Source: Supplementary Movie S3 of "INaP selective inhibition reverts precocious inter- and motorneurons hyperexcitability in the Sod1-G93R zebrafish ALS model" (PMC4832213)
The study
The authors use stable transgenic zebrafish that over-express either wild-type Sod1 (wtSod1) or Sod1 with the ALS-linked G93R mutation (mSod1), and compare them with non-transgenic siblings (Ctrl) in motor behaviour, motor nerve anatomy and spinal neuron activity, with and without the drug riluzole.

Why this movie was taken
It belongs to the touch test on embryos at 48 hours post-fertilization (hpf). The embryo is mounted dorsal side up in low-melting-point agarose; the agarose behind the yolk ball is removed and a drop of water added. The trunk above the yolk ball is touched with the tip of a microloader, at least five times per embryo in the assay. Plain stereomicroscope video, single panel, no fluorescent marker, room temperature; the methods give 45 frames/s for recording. No clock, scale bar or label is seen in the frames supplied. The genotype is not stated: Movies S3 to S5 are cited together, and this one may be the control (unsure).

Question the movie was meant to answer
How does the embryo's body move, if at all, when touched, how far does the tail bend, and for how long?

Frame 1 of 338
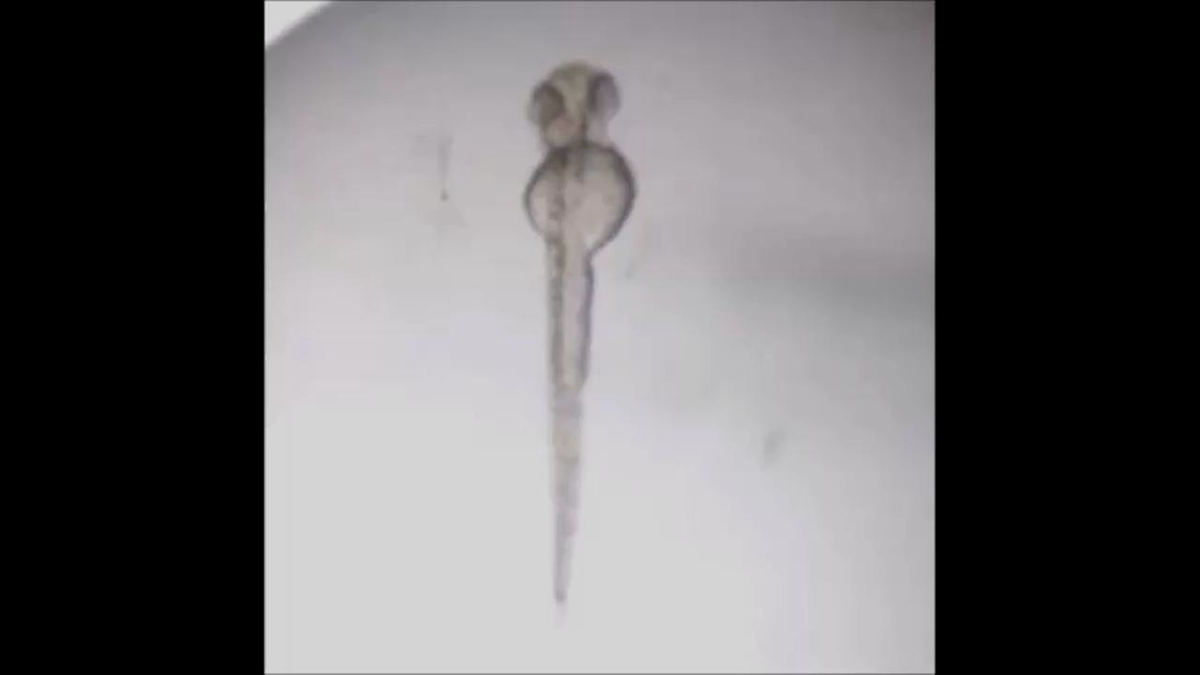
This is a zebrafish embryo at 48 hpf with a working touch-escape circuit. In other work, touch on the trunk excites Rohon-Beard sensory neurons, whose endings lie in the skin. They drive spinal interneurons, including commissural cells that carry excitation to the opposite side, and send signals up to hindbrain reticulospinal neurons such as the Mauthner cells. Motor neurons then release acetylcholine onto the segmental trunk muscle. One side contracts first, usually away from the touch, while glycinergic commissural neurons silence the other; the sides then alternate to produce swimming.

The agarose holds the head, so a response can show only in the freed trunk and tail, where bend size and duration are the readout of the whole chain. The experiment asks whether mutant Sod1 alters that output, though this embryo's genotype is not stated and cannot be judged by eye.

At present the motor system appears to be at rest: the body runs straight from the yolk ball to the tail tip, with no bend to suggest that muscle on one side is dominating. Spontaneous coiling normally fades well before this age, so a quiet embryo is expected. No probe is clearly touching the trunk, and one still frame cannot exclude small movements.

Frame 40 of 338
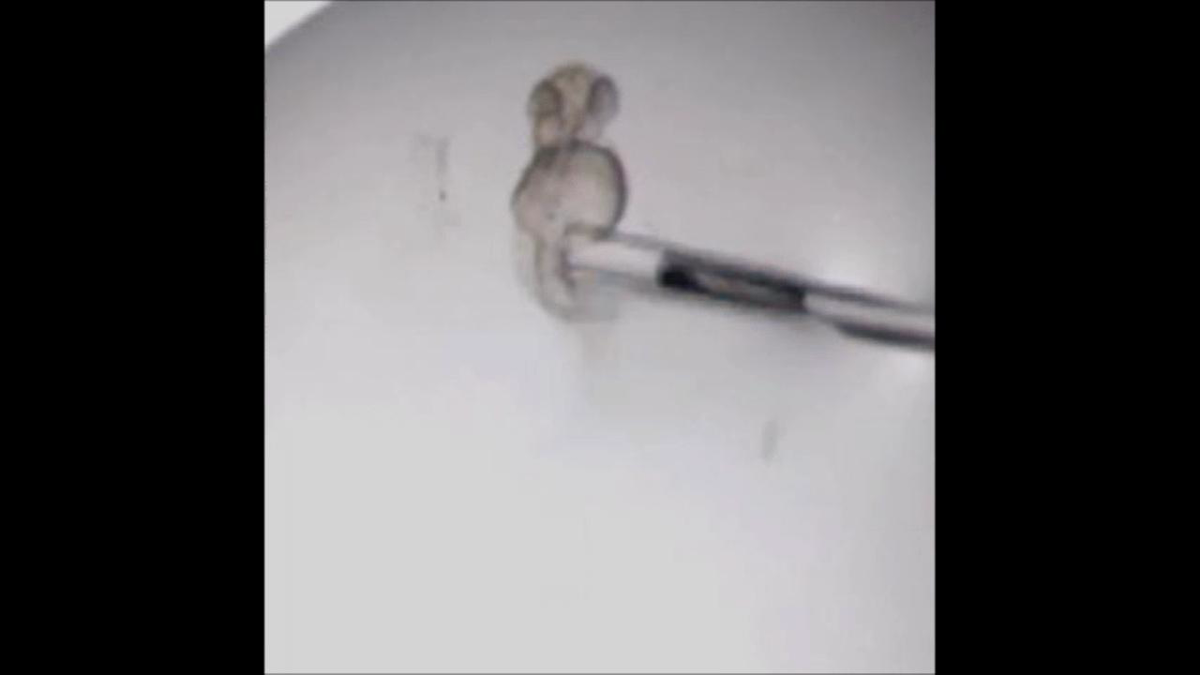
The embryo has turned touch into a strong motor response, and its first visible bend is directed away from the probe. The probe meets the flank just behind the yolk ball about eight frames before now, and for some six frames it only levers the trunk aside, with the tail sharp and straight. Then, within one frame, the tail curls to the untouched side until its blurred tip reaches the level of the yolk, roughly a right angle from the resting body line. A pushed tail would trail behind the trunk; here the tip leads, so motor neurons on the far side are probably recruiting muscle along many segments while the touched side is held silent.

One frame later the trunk folds tightly toward the touched side and the tail is smeared, so contraction has already changed sides. In other work, touching the trunk of younger, head-embedded embryos always evoked a first turn to the opposite side (PMC4904276), and Rohon-Beard neurons are thought to use commissural CoPA interneurons to carry this excitation across (PMC4179717). Sensory input, synaptic drive and muscle clearly work here; genotype remains open.

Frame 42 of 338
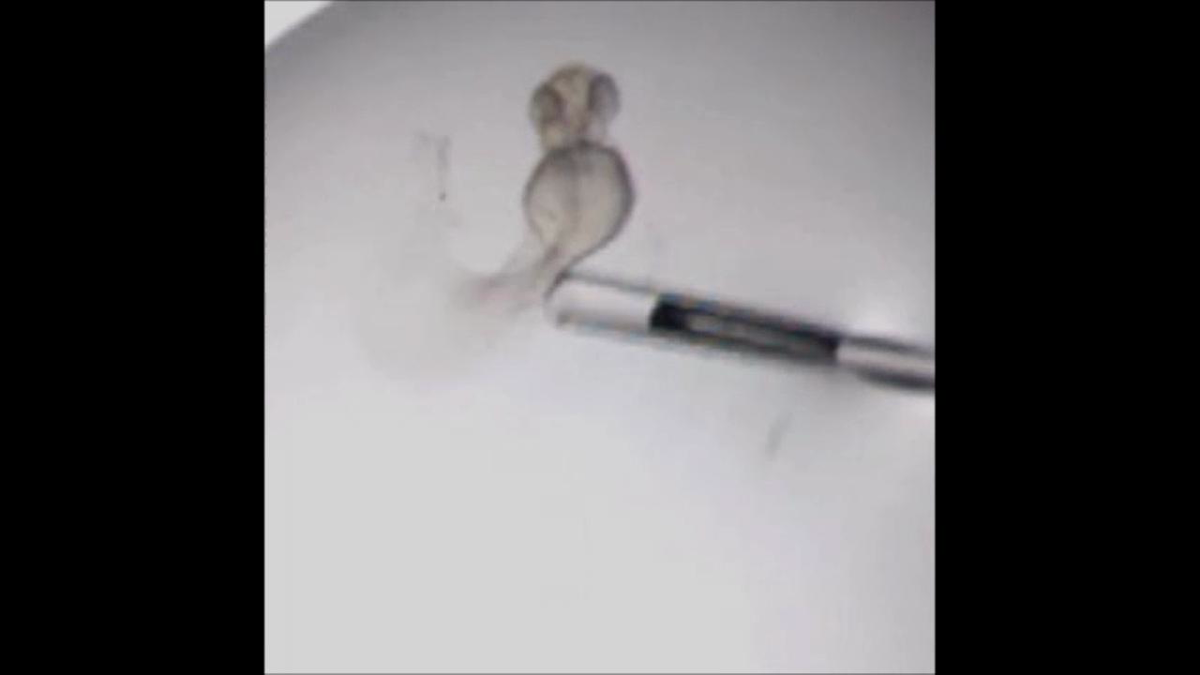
The embryo has switched its bend back to the far side: the trunk that curled toward the probe now angles sharply away from it, and the tail is smeared into a faint fan on the far side, still moving too fast to be frozen. The motor circuit is therefore probably alternating, with motor neurons on the far side now driving their muscle while the near side relaxes. In other work, glycinergic commissural neurons hold one side silent during the opposite burst, and excitatory interneurons on each side power its own turn.

The reversal takes at most two frames, about 45 ms if the stated rate applies, but the middle frame repeats the first, so extra beats could be missed. The probe still lies against the trunk and may push the fold, and elastic recoil may help, but neither readily explains such rapid tail movement. After the first turn away and the fold toward the probe, this third bend makes left-right alternation the simplest reading.

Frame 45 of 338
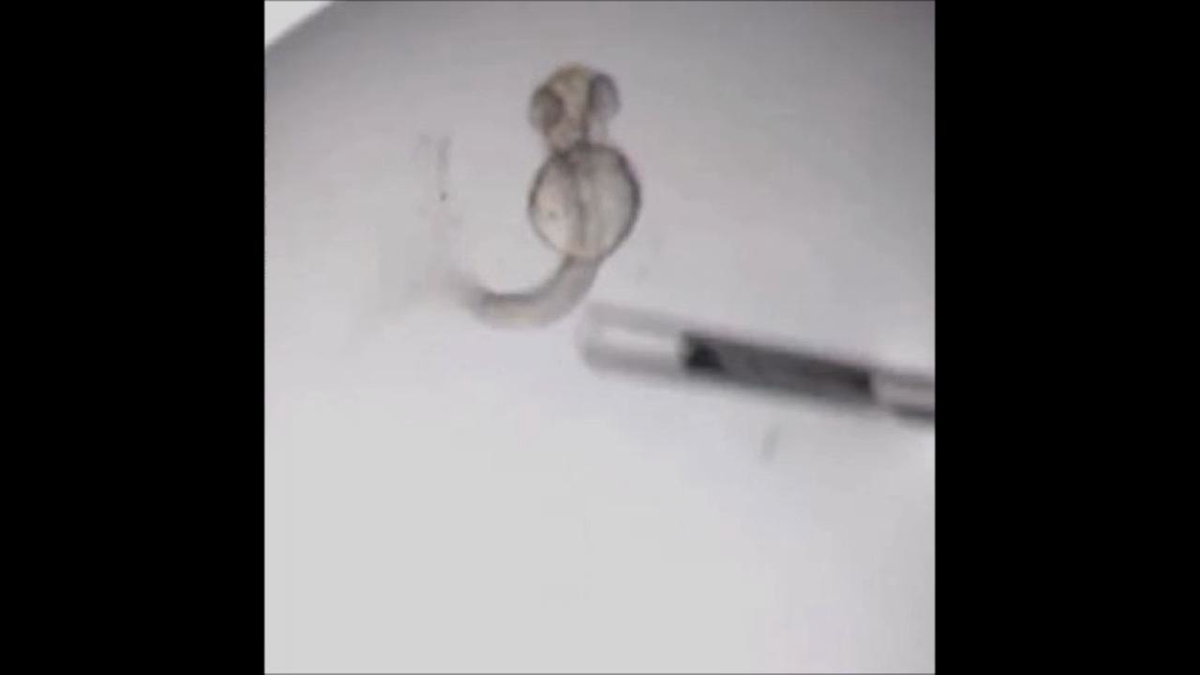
The embryo keeps beating from side to side as the probe pulls away, so the response now looks like swimming output rather than a passive fold. From its bend away from the probe, the trunk swings across to the probe side, then returns to a smooth, wide curve on the far side. A gap now separates trunk from probe, so pushing cannot hold this bend; motor neurons on the far side are probably contracting their muscle along many segments. This weakens the pushing and recoil explanations raised earlier.

The front of the trunk is sharp while the tail tip is smeared, as expected if the tip sweeps fastest or the bend is still travelling tailward. In other work, brief touch triggers several beats because spinal interneurons sustain the alternation. One cycle takes at most three frames, about 67 ms at the stated rate, but one frame is a repeat, so the true beat may be faster.

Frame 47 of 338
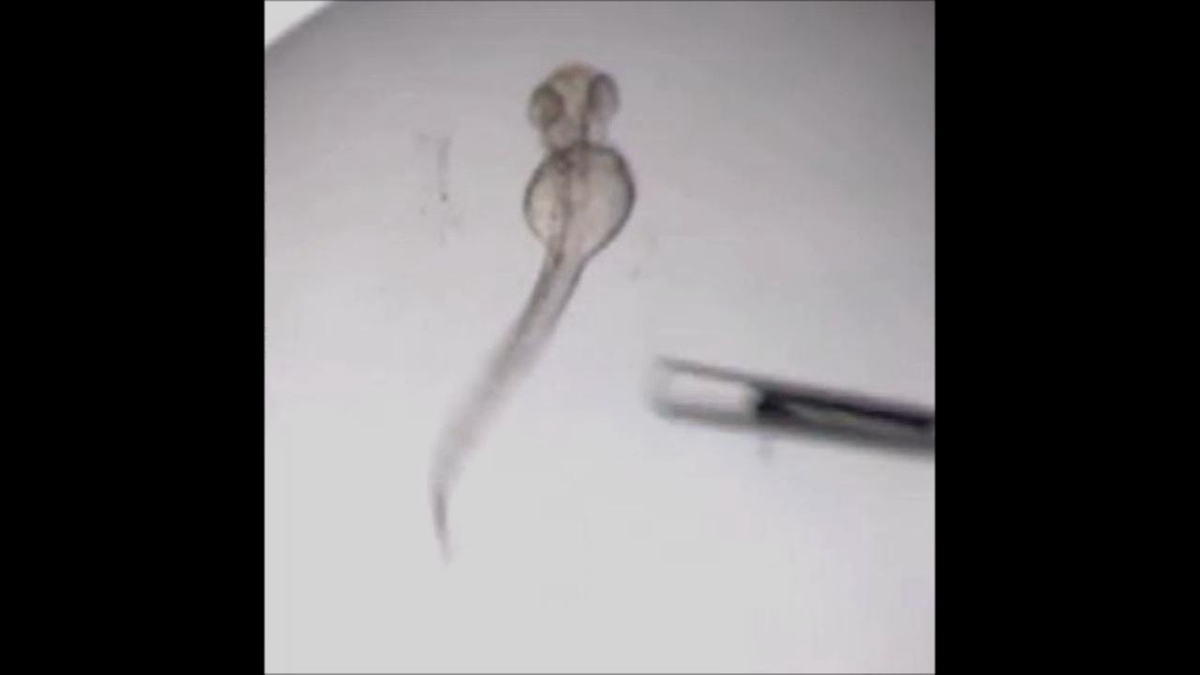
The embryo has released the wide bend away from the probe and is probably in mid-stroke, with different body levels curving in opposite directions. The front of the free trunk still leans to the far side, while the tail tip hooks back toward the probe side, giving a shallow S. In other work, motor neurons fire progressively later from head to tail, so front and rear segments can contract on opposite sides and push a wave backward against the water. A passively lagging tip could also make this hook if the trunk is swinging to the far side again; the stroke's direction cannot be read here.

The mid-tail is softly blurred, so it still moves, although the probe is now well clear. Movement outlasting contact fits a self-sustained spinal rhythm. The smaller bend could mean fading drive or simply a mid-beat position, and another beat may have been missed because the preceding frame is a repeat.

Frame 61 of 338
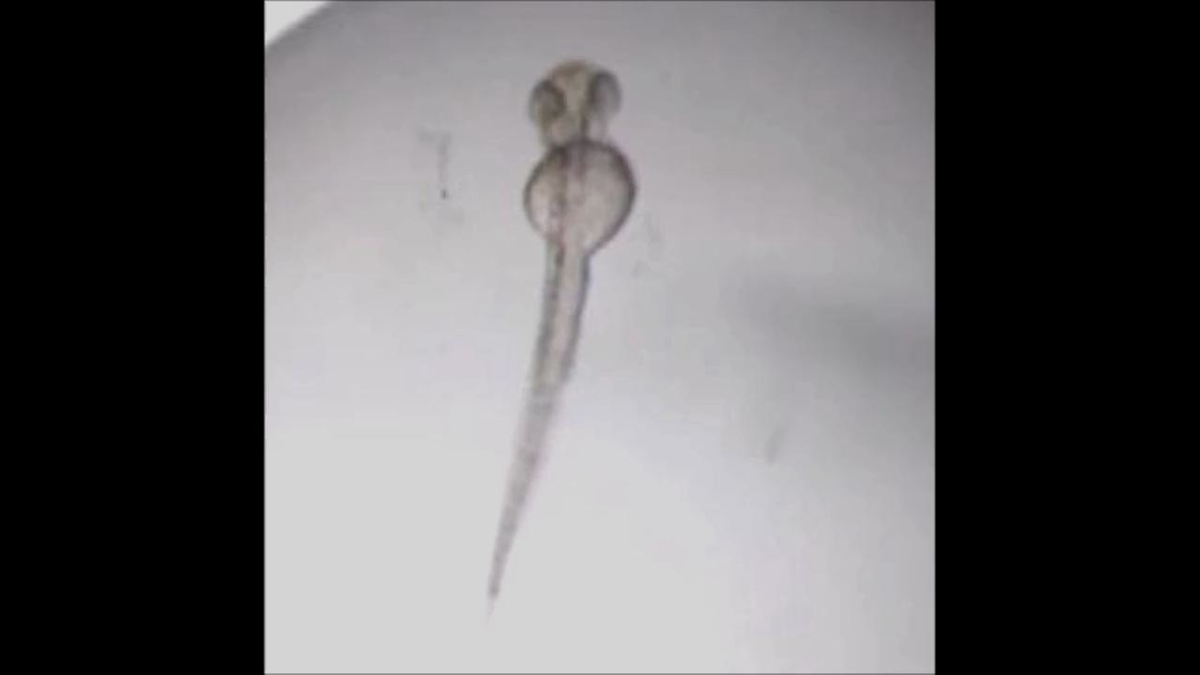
The embryo has ended its swimming burst, and its trunk muscle is relaxing. Within two frames the rear hook of the S-shape opens and the tail becomes sharp. The remaining lean away from the probe then shrinks by about two thirds over the next ten frames, roughly 0.2 s at the stated rate, ever more slowly and with no swing to the other side. A slow, one-way return suggests that spinal drive has stopped and that the elastic notochord and water drag set the pace, although weak muscle tone could contribute. This favours fading drive as the reason for the smaller bend noted before.

Before the tail is straight it sways briefly to the far side and partly returns. This coincides with the probe leaving the focal plane, so stirred water is the likeliest cause; a weak last contraction remains possible.

Vigorous beating thus ended within about 16 frames of contact, some 0.35 s. In other work, spinal excitation decays once brief touch input ends, keeping escapes short.

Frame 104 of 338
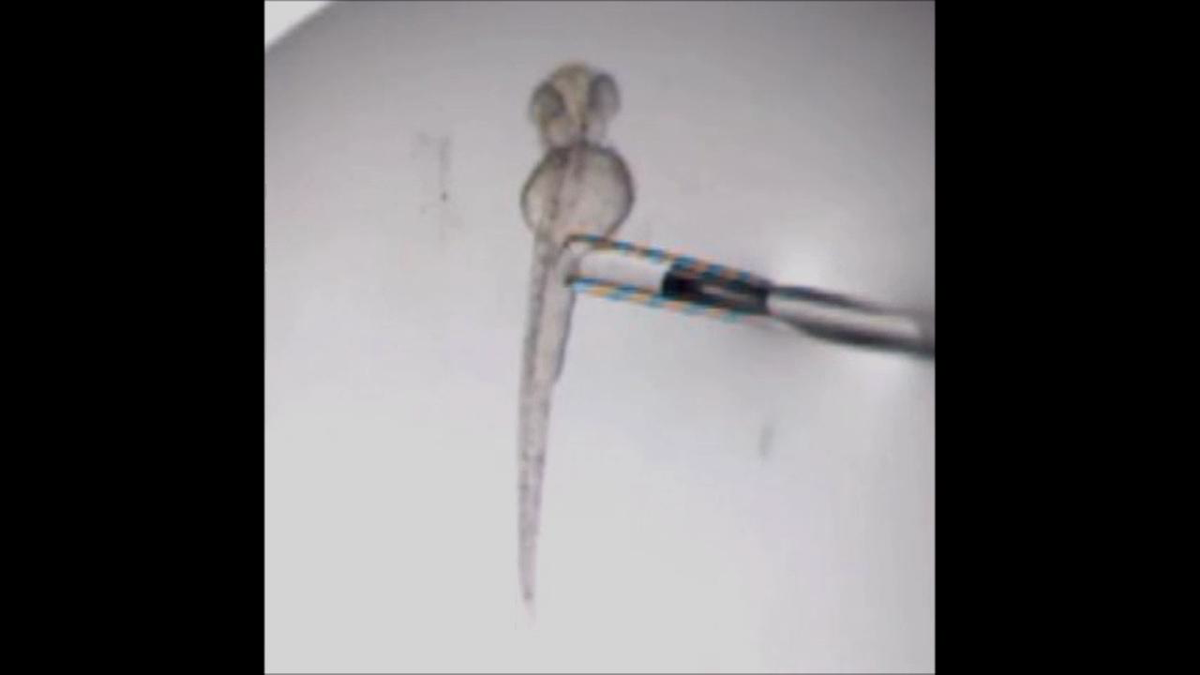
The embryo returns to rest and has not yet visibly answered a second touch. The remaining lean of its tail away from the probe shrinks one way and ever more slowly over about 18 frames, roughly 0.4 s at the stated rate. This supports passive recoil with the motor neurons quiet. As the probe drops back into focus, the tail hops within about three frames to just past its resting line, then settles. That is faster than the recoil before it, so stirred water probably moves the tail, yet no escape follows and the body stays straight while the probe approaches.

By now the probe has met the flank just behind the yolk ball and pushes the trunk aside. The tail shifts with it, sharp and nearly straight, as expected of a passive push rather than one-sided contraction. Contact was reached, or nearly so, about seven frames earlier. In other work, escapes can start within tens of milliseconds, so firm contact may be very recent, or slow pressure may excite Rohon-Beard endings weakly. Lingering inhibition or habituation after the first escape is also possible, but one delayed response cannot establish it.

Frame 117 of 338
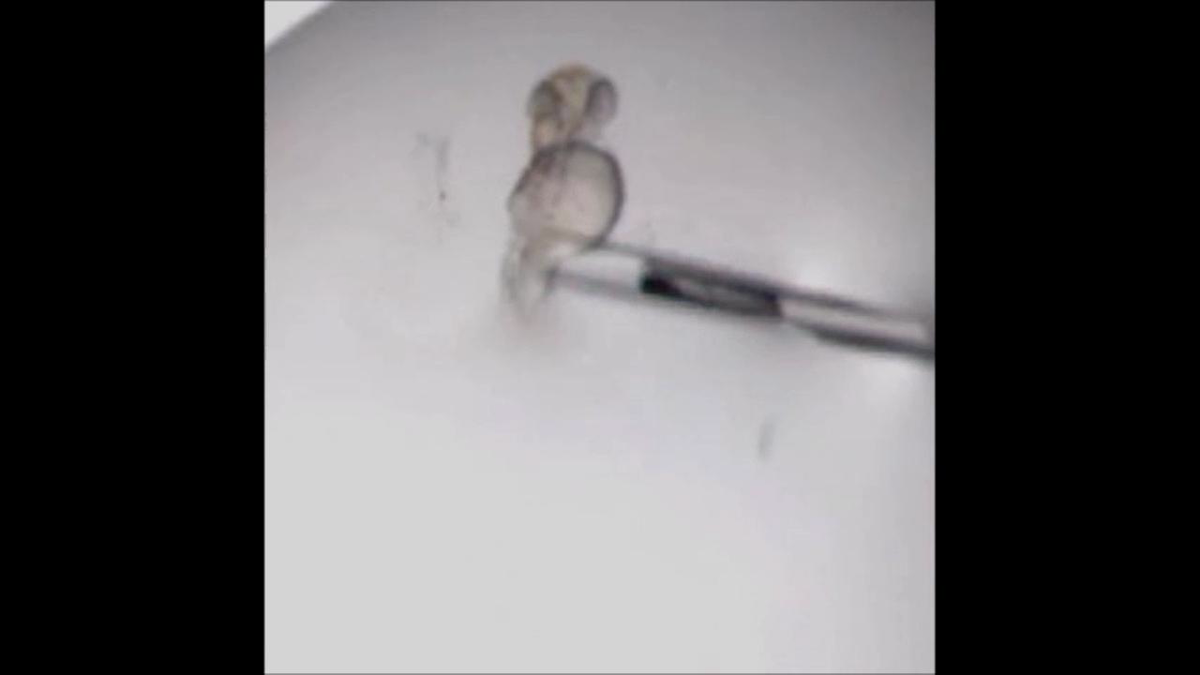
The embryo now answers the second touch with a full escape, so the delay did not mean its circuit was unresponsive. Until seven frames after the last note, the probe pushes harder and the tail pivots steadily to the far side, sharp and straight, as a passive lever would. Within the next two frames the trunk folds and the tail sweeps under the probe as a blurred loop. The push is directed away from the probe, so it cannot readily explain this fold; muscle on the touched side is probably contracting. Two frames later the tail fans to the far side, then smears almost out of sight, consistent with rapid alternation.

The slow pressure probably recruited touch-sensory endings gradually until reticulospinal or spinal neurons reached threshold, making strong habituation less likely. The first bend seen here is toward the probe, unlike the first touch; since that turn away lasted only one frame, one here probably fell unseen between frames. The yolk and head also tilt, suggesting that trunk forces reach the held front, with the probe perhaps contributing.

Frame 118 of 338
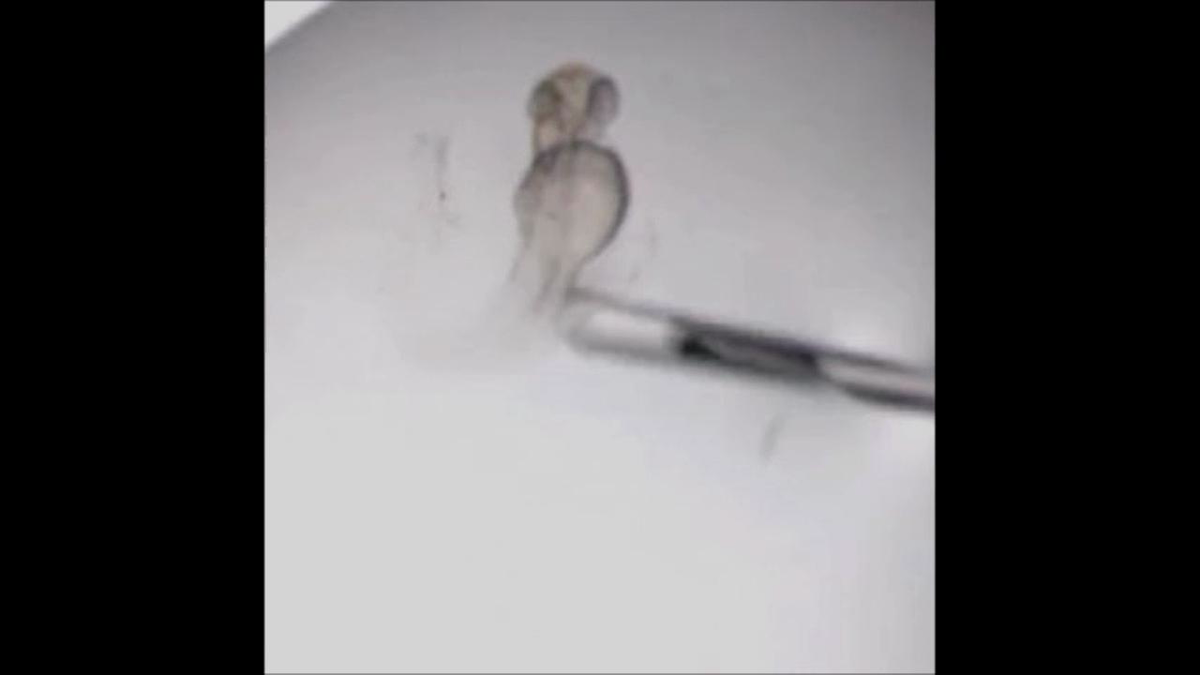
The embryo is still swimming hard: within one frame, about 22 ms at the stated rate, its smeared trunk becomes a faint, broad fan reaching to the side away from the probe. The trunk root just behind the yolk is partly resolved while the tail is almost erased, as expected when the bend's speed builds toward the free tip. Motor neurons on the far side are probably driving this sweep, but the blur may hold parts of two strokes, so its direction and the number of beats cannot be read.

The probe slides tailward and backs off, though its tip still lies beside the trunk. As it does so, the yolk and head swing back toward their resting line. That timing suggests the probe's push caused more of the earlier tilt than I allowed, although a reversing trunk could also pull the front back. The easing push cannot readily explain a tail sweep away from the probe, which again favours active muscle.

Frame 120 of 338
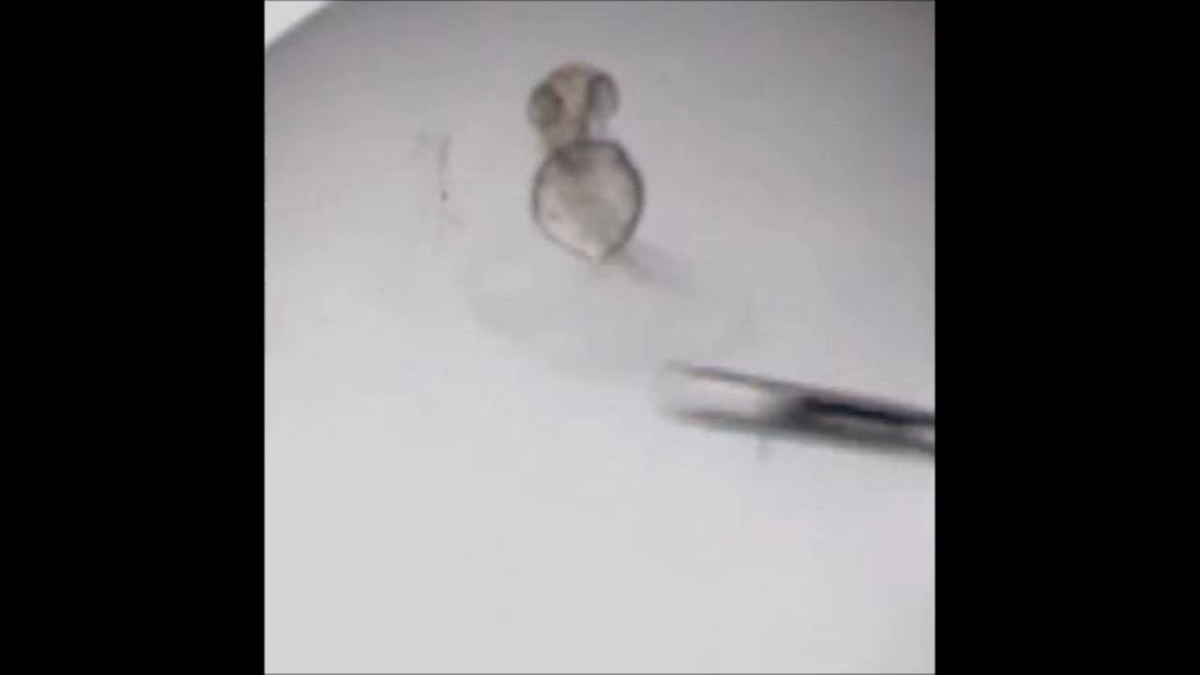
The embryo has reversed its stroke and keeps swimming now that the probe has let go. The root of its trunk, which leaned away from the probe, now leaves the yolk angled toward the probe side, so motor neurons on that side are probably driving their muscle while the far side is inhibited. The tail is only a faint, broad smear reaching both sides of the body line, as expected if it swept through a wide arc within one exposure. The reversal took at most two frames, about 45 ms at the stated rate, but the middle frame is a repeat, so a beat may be missing.

The probe is now clear of the trunk, so it cannot be pushing this bend. The yolk also swings toward the probe side, its rear end pointing that way. Release from the probe and recoil of the agarose-held front probably contribute, but the strongly bent, fast-moving trunk suggests that muscle force is also turning and perhaps rolling the body.

